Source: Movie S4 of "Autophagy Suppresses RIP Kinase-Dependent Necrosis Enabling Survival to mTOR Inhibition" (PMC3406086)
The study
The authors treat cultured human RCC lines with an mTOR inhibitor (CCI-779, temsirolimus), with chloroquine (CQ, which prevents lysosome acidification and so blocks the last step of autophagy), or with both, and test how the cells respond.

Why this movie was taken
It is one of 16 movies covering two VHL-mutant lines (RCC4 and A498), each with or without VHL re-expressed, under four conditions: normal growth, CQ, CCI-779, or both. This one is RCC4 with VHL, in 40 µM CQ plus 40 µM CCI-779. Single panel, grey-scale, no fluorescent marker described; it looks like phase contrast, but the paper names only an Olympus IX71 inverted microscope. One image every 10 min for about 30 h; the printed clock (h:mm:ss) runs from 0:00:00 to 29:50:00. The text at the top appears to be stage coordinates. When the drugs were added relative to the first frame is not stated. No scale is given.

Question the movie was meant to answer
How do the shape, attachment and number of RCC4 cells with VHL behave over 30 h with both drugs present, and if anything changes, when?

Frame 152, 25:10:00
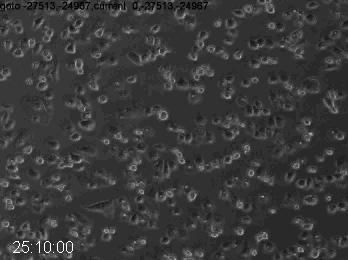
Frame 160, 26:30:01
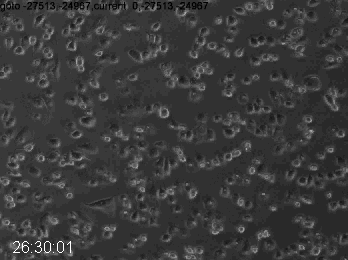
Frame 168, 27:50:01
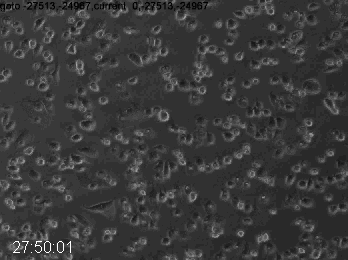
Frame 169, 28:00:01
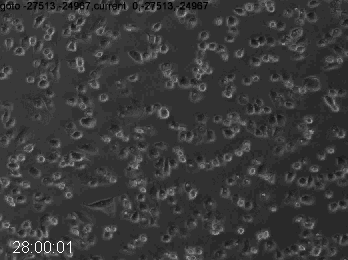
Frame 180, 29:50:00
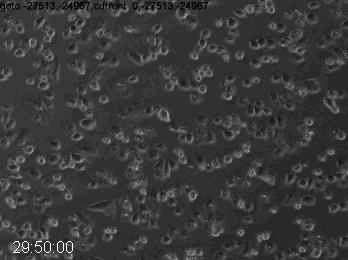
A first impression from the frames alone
A collapsed cell expands again two to three hours later as a broad, dark-centred body. The cell holds a bright oval rim until 25:10. It collapses to a narrow slanted body by 25:41–26:30, is wider at 27:10, and is a broad, dim, dark-centred oval at 27:50 that persists to 29:50. Note 16 and the summary stop at the narrow stage. Collapse then expansion does not fit simple loss of contents. Shrinkage followed by lytic swelling would fit, as would delayed membrane failure after apoptosis-like condensation (inference). Limited respreading is less likely but not excluded, since the final body is larger yet shows no clear thin moving margin.

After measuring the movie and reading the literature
Collapsed dying cell turns broad, dim and dark-centred
One drug-treated kidney cancer cell that had stayed rounded for hours collapsed to a narrow bright body and over the next two hours became dim, two-rimmed and dark-centred, which looks more like a dying cell losing its optical density than one recovering, although real swelling could not be proved.

The sequence the reader saw is in the pixels, but 'expands again' is only partly supported. One cell keeps an oval rim to frame 152, collapses within four frames to a slanted bright bar, and from about frame 161 becomes a dim, two-rimmed, dark-centred body by frames 168-170. Its rim brightness falls from about 105 to 74 and its darkest patch from 47 to 29. Reference cells and field sharpness stay nearly constant and the object is continuous, so focus, drift and replacement are excluded.

Size is the weak point. Two of five outline measures rise (a check by 10-20%; a check, biased, and failed by one control) and three do not. The fixed-level outline, which both reference cells pass, gives 140 pixels at the narrow stage and 140 later. What surely changes is the interior and the contrast. True swelling is unproved.

Other cells in this field also lose a bright rim: six were examined, chosen because they changed. A rise in outline was found in four of six by one method and one of six by another. Three show a clear switch to a dark centre within one to three frames. By inference, a refractile body that goes dim and dark-centred has lost optical density, most simply through membrane failure with hydration or leakage. Against this, the target had a dark centre and dim rim much earlier, at frames 64-76, so the look is not specific to lysis. It also still drifts by 1.6 pixels at the end. A tilting corpse, a contrast change or slight relaxation of a living cell remain open. No dye, reporter or inhibitor exists for this movie, so cause and pathway are untested.

The exact sequence was not found in five other movies, but the search there was swamped by moving cells. Three A498 cells in one of them lose refractivity.

The paper uses the movies only to show killing with or without VHL. Its still panels and assays show no single-cell course; membrane rupture is stated without data. The nearest paper opened, a label-free phase study, already describes dense cells that later lose mass at rupture. What remains is an unmarked, single-field example of a known kind, and a weak hint that membrane failure may lag rounding by many hours.

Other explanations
(1) A dead disc-like body tilts onto its edge and settles back: about 20%. FOR: fixed-level outline unchanged, slanted narrow stage, small centroid shifts. AGAINST: the bright rim never returns; other cells darken in place.
(2) Relaxation or limited respreading of a still-living cell: about 8%. FOR: the late look resembles the same cell at frames 64-76, and slight movement continues to frame 180. AGAINST: no protrusion or advancing thin margin; contrast stays low. Not excluded without a dye.
(3) Contrast redistribution only, such as rim loss with a pre-existing grey zone unmasked and no loss of contents: about 10%. FOR: grey zone above the bar throughout; three outline measures flat or falling. AGAINST: two separated rims and an outward move of the lower rim.
(4) Another cell, focus shift, splice or drift: about 1% (44 against).

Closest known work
Nearest: PMC6994697 (opened by keyword): label-free time-lapse of prostate lines in which dense cells later lose mass steeply at membrane rupture, read as secondary necrosis, versus low-density swelling in primary lysis. Same: dense stage followed by loss of optical density. Differs: quantitative phase plus caspase and PI dyes, other cells and drugs. Left as new: only an unmarked example in an RCC line under CQ plus CCI-779.
PMC5216131 (opened by keyword): secondary necrosis with swelling after apoptosis, via caspase-3 and DFNA5; differs in cells, trigger and markers.
PMC5752838 (opened by keyword): review of membrane changes in cell death; general sequence only.
PMC3406086: source, see above.
PMC8720079, PMC9047449: listing only, not opened.

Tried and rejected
Fixed-seed segmentation jumped between neighbours and is not used. Searches for bright-drop and dark-centre events recovered the target but mostly found motion in the other movies, so no frequency is claimed. Half-maximum ray outline is biased when a rim dims, and a control failed it; the fixed-level version passed both controls but saw no widening of the target. My first draft called the area rise firm, the end state static, and cell 69,43 a shrink-then-widen repeat; checks do not support those statements without qualification and they are withdrawn. Focus, drift, splice and cell replacement were rejected.

